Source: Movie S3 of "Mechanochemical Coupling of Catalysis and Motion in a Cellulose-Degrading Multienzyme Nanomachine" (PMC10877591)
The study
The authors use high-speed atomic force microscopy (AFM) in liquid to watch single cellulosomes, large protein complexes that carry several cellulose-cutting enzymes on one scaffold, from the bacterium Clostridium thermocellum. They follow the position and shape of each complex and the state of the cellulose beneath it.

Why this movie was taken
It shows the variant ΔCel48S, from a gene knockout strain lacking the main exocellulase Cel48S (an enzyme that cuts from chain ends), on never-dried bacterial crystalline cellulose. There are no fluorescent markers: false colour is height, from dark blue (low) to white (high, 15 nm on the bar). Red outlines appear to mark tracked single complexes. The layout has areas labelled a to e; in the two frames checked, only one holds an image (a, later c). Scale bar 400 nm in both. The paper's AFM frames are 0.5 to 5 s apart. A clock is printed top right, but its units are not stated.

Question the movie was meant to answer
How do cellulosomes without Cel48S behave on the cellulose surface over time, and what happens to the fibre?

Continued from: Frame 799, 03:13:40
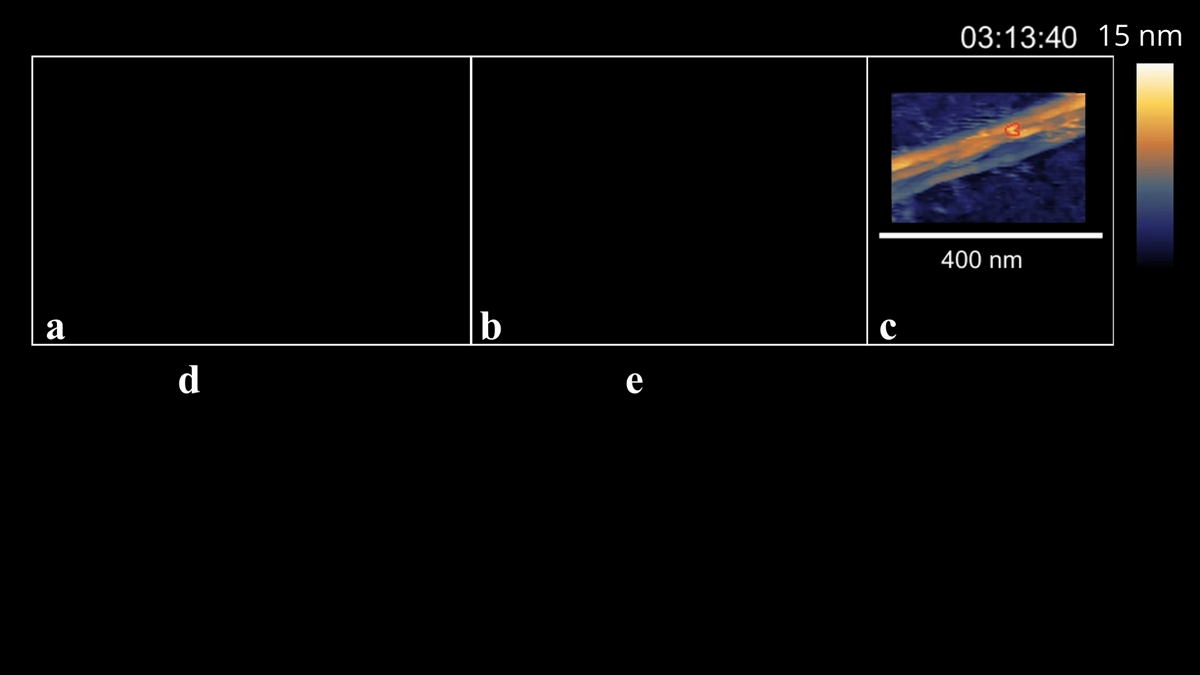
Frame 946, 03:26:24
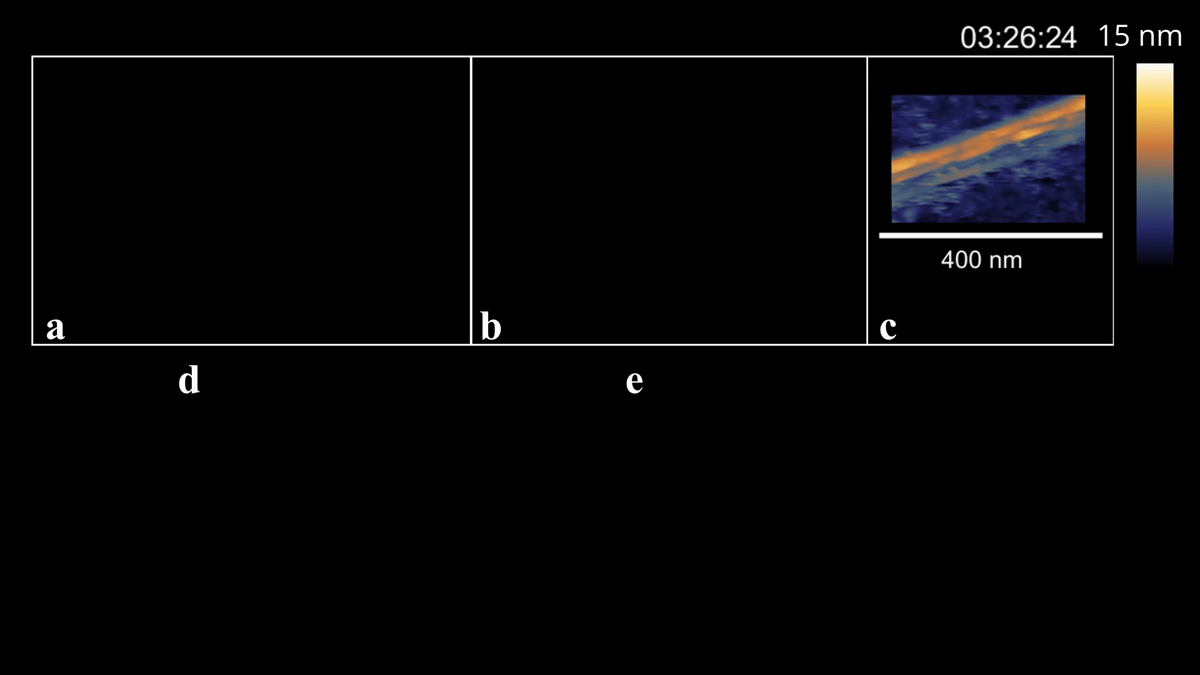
The ΔCel48S cellulosomes keep exchanging here, with one stay of about four minutes. The complex at the strand junction is no longer outlined by 14:08, and by 16:02 one is tracked on the lower strands well over 100 nm away; none is outlined from 16:16 to 18:38. From 20:03 to 24:27 a complex occupies the lower strands' outer edge almost continuously, shifting mostly 10-20 nm as its outline changes, probably one flexible, anchored complex.

On the higher strand, elongated complexes appear at 23:44. Between 24:16 and 24:38 an elongated, raised body is found successively farther back along the strand, by about 90 nm in 22 seconds, and it is gone by 24:48. This could be one aligned complex sliding for a short run, or separate visitors landing in sequence; two or three views cannot decide. A raised patch persists close to the original site, so that complex may have stayed undetected, or the patch may be cellulose.

The higher strand stays continuous. The lower strands end about 0.3 nm lower and more streaked than at 13:40, which could mean fibrils loosening or being digested slowly by the remaining enzymes. Lost protein or tip noise could look similar, so net digestion remains unproven.

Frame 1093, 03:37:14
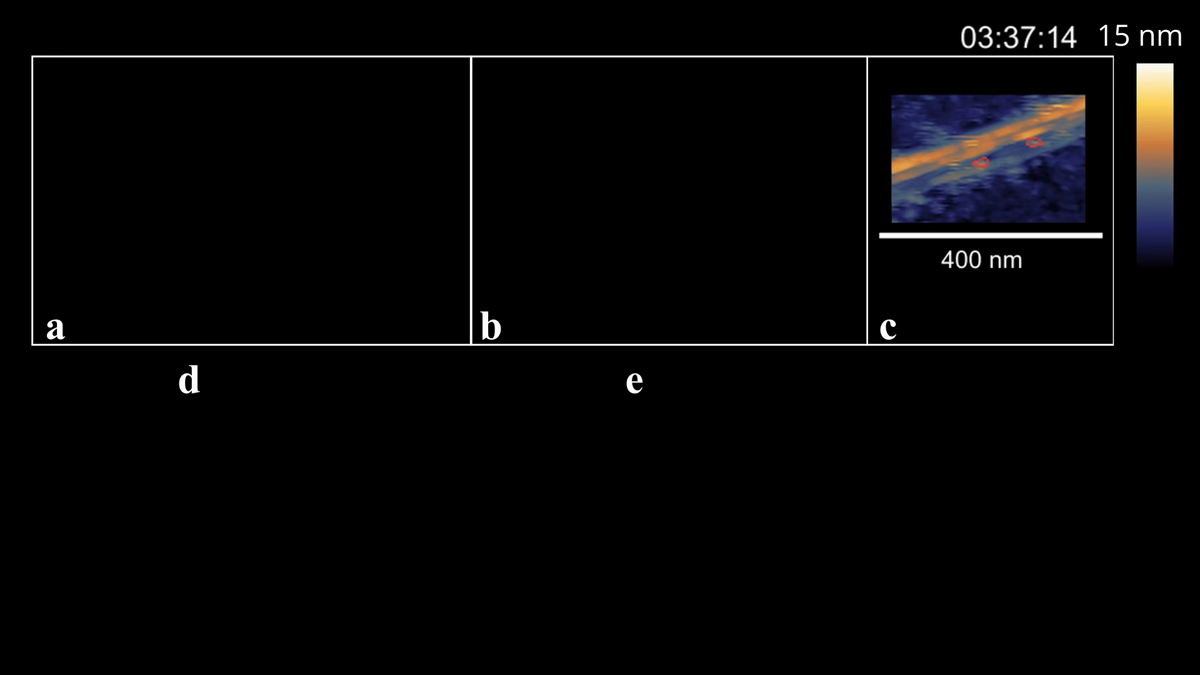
The ΔCel48S cellulosomes are now exchanging over the whole bundle, with stays of seconds to about a minute and a half. A compact, tall complex sits on the higher strand at 28:21 and none is outlined at 30:08. One lies near the strand junction from 30:40 to 32:05. From 31:54 to 32:58 another occupies the lower strands' outer edge, within about 10 nm of the place held for four minutes before, so that site probably offers good contacts. Two irregular complexes, about 70 nm apart, lie along the higher strand's far edge at 33:51. By 35:27 the tracked sites are different again, and at 37:14 two smaller outlines occupy the lower-strand side, one beside the persistent raised patch. The changing number and scattered order fit short binding and release better than sliding, though missed detections or faster movement could contribute.

The higher strand stays continuous. The lower strands are still traceable, and their height holds level after the earlier fall, which weakens my earlier suggestion of slow digestion. The higher strand looks slightly narrower midway at 37:14, but streaks there suggest loosely held protein or unstable scanning, so one view cannot establish cellulose loss.

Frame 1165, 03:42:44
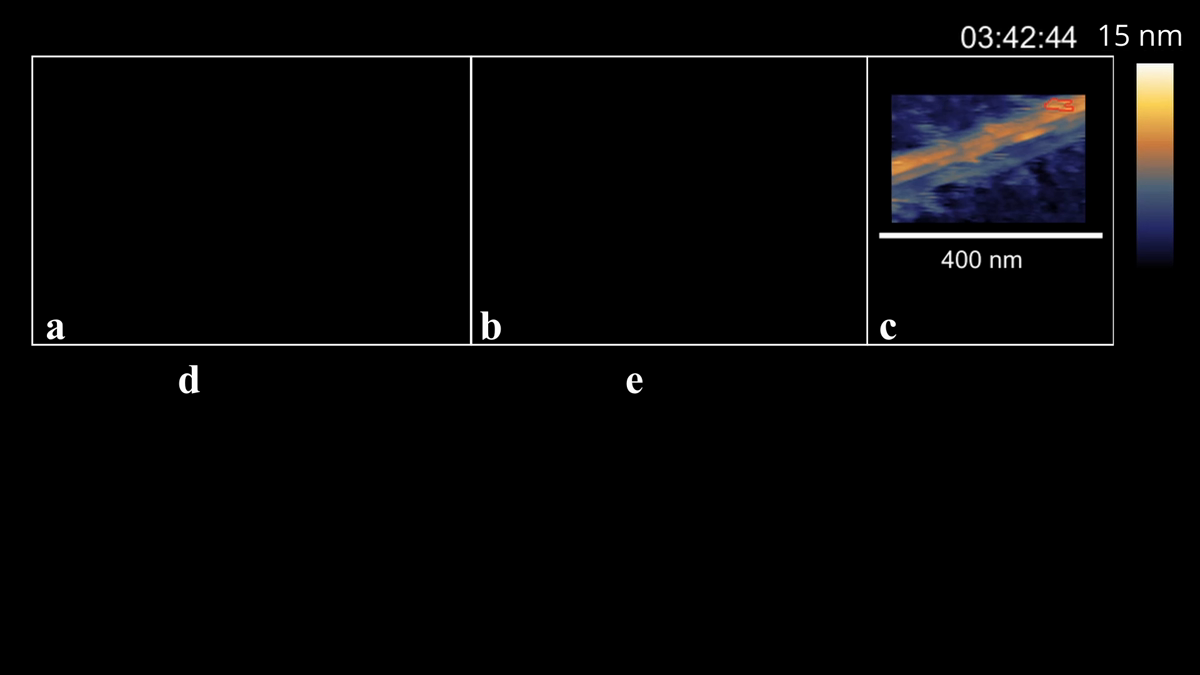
The ΔCel48S cellulosomes now show both behaviours on the higher strand, a fast run and a long stay. A tall, elongated complex midway along the strand at 38:07 lies successively farther along it in each view to 38:50, about 115 nm in 43 seconds, stretching along the strand to nearly 100 nm on the way, and is gone by 39:00. The raised body itself moves with the outline, and the raised patch stays still. This is the best candidate for sliding here, though a series of different visitors cannot be excluded.

From 38:18 to 42:44 another complex is outlined near the strand's far end in nearly every view, within about 20 nm. Its outline goes from hooked to compact to about 50 nm long and split. Probably one flexible, anchored complex shifts back and forth, though the last outline could include a second. The moving complex was last tracked about 50 nm short of it, so it may have joined it or let go.

Other visits are short: three further outlines at 39:54 are gone by 40:58. The complex beside the raised patch stays from 37:14 to 38:18, then leaves with the patch unchanged, so the patch is probably cellulose.

The narrowing at 37:14 does not persist, favouring loosely held protein over cellulose loss. The strand's fresh ragged edge midway at 42:44 needs the same caution; both strand levels remain continuous.

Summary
Cellulosomes dock on cellulose through a carbohydrate-binding module on a flexible scaffoldin, which holds several cellulases near the chains. In other work, Cel48S is the major exocellulase, and deleting its gene markedly slows hydrolysis of crystalline cellulose [PMC5766998].

Without it, the complexes still bind, in three separate recordings. In the first (00:21:15-00:41:54), one complex stays beside the flanking strand, shifting under 20 nm, others come and go, and later ones settle in the groove between strands. In the second (02:10:40-02:44:11), a complex holds one outer-strand site within about 5 nm from 02:18:28 to the end, more than 25 minutes if the clock reads hours, minutes and seconds, while others shift by 25-40 nm, in both directions. In the third (03:13:40-03:42:44), exchange dominates, with stays of about four minutes and one quick run along the higher strand (03:38:07-03:38:50).

The movie closes with plotted tracks of two rounded complexes, not tied to a particular recording. They accumulate 47 nm of path in 383 s and 42 nm in 352 s, yet end within about 10 nm of where they began: wandering around a site, without directed travel.

The main strands remain continuous throughout.

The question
The movie answers this partly. Most ΔCel48S cellulosomes either leave soon or sit, wander within about 10 nm and reshape. Directed movement is rare and short: about 45 nm in steps at 00:36:43-00:40:02, with a gap, and about 115 nm in 43 s at 03:38:07-03:38:50. Both could still include replacement by a second complex.

The fibres survive. The first recording shows no clear thinning. Lower strands lose roughly half a nanometre between 02:10:40 and 02:15:16, and about 0.3 nm between 03:13:40 and 03:26:24, then stay level, which fits lost protein or scan changes as well as digestion. In a companion movie from the same study, with cellulosomes that are probably wild type, a thin fibre nearly vanishes within half an hour, so large losses are detectable by this method. That fibre was thinner and longer exposure times are unknown, so it is not a matched control. The recordings cannot be joined into one fibre's history, and no enzyme-free cellulose is shown.

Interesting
1. Long-stay and visiting complexes coexist on one bundle. Stays could reflect multivalent binding, stalled enzymes or favourable sites. I am fairly confident of the mixture, less so of separate classes, since tracking misses complexes for single views. Dwell times compared with wild type and with a binding-module mutant would test this.

2. Some sites are used again: the groove between strands (00:37:46-00:41:54), a site on the tall stretch (02:33:21, 02:42:45) and a lower-strand edge (03:20:03, 03:31:54). Grooves or defects may offer more contacts or accessible chains. Confidence is moderate for reuse, low for the cause; on the tall stretch, height is off the scale and cannot be checked. Binding maps compared with random placement, with and without catalytic activity, would test this.

3. The fastest runner is drawn out along the strand, while the long residents and the plotted tracks are compact. In another companion movie, a complex that travels about 86 nm in 42 s is elongated for much of its run too. Alignment of the scaffoldin along chains might accompany movement, and losing the main chain-end cutter might make such runs rare. Confidence is low, from one or two events, and scan noise or neighbours can mimic a stretched outline. Shape and speed for every complex, wild type against ΔCel48S, would test this.

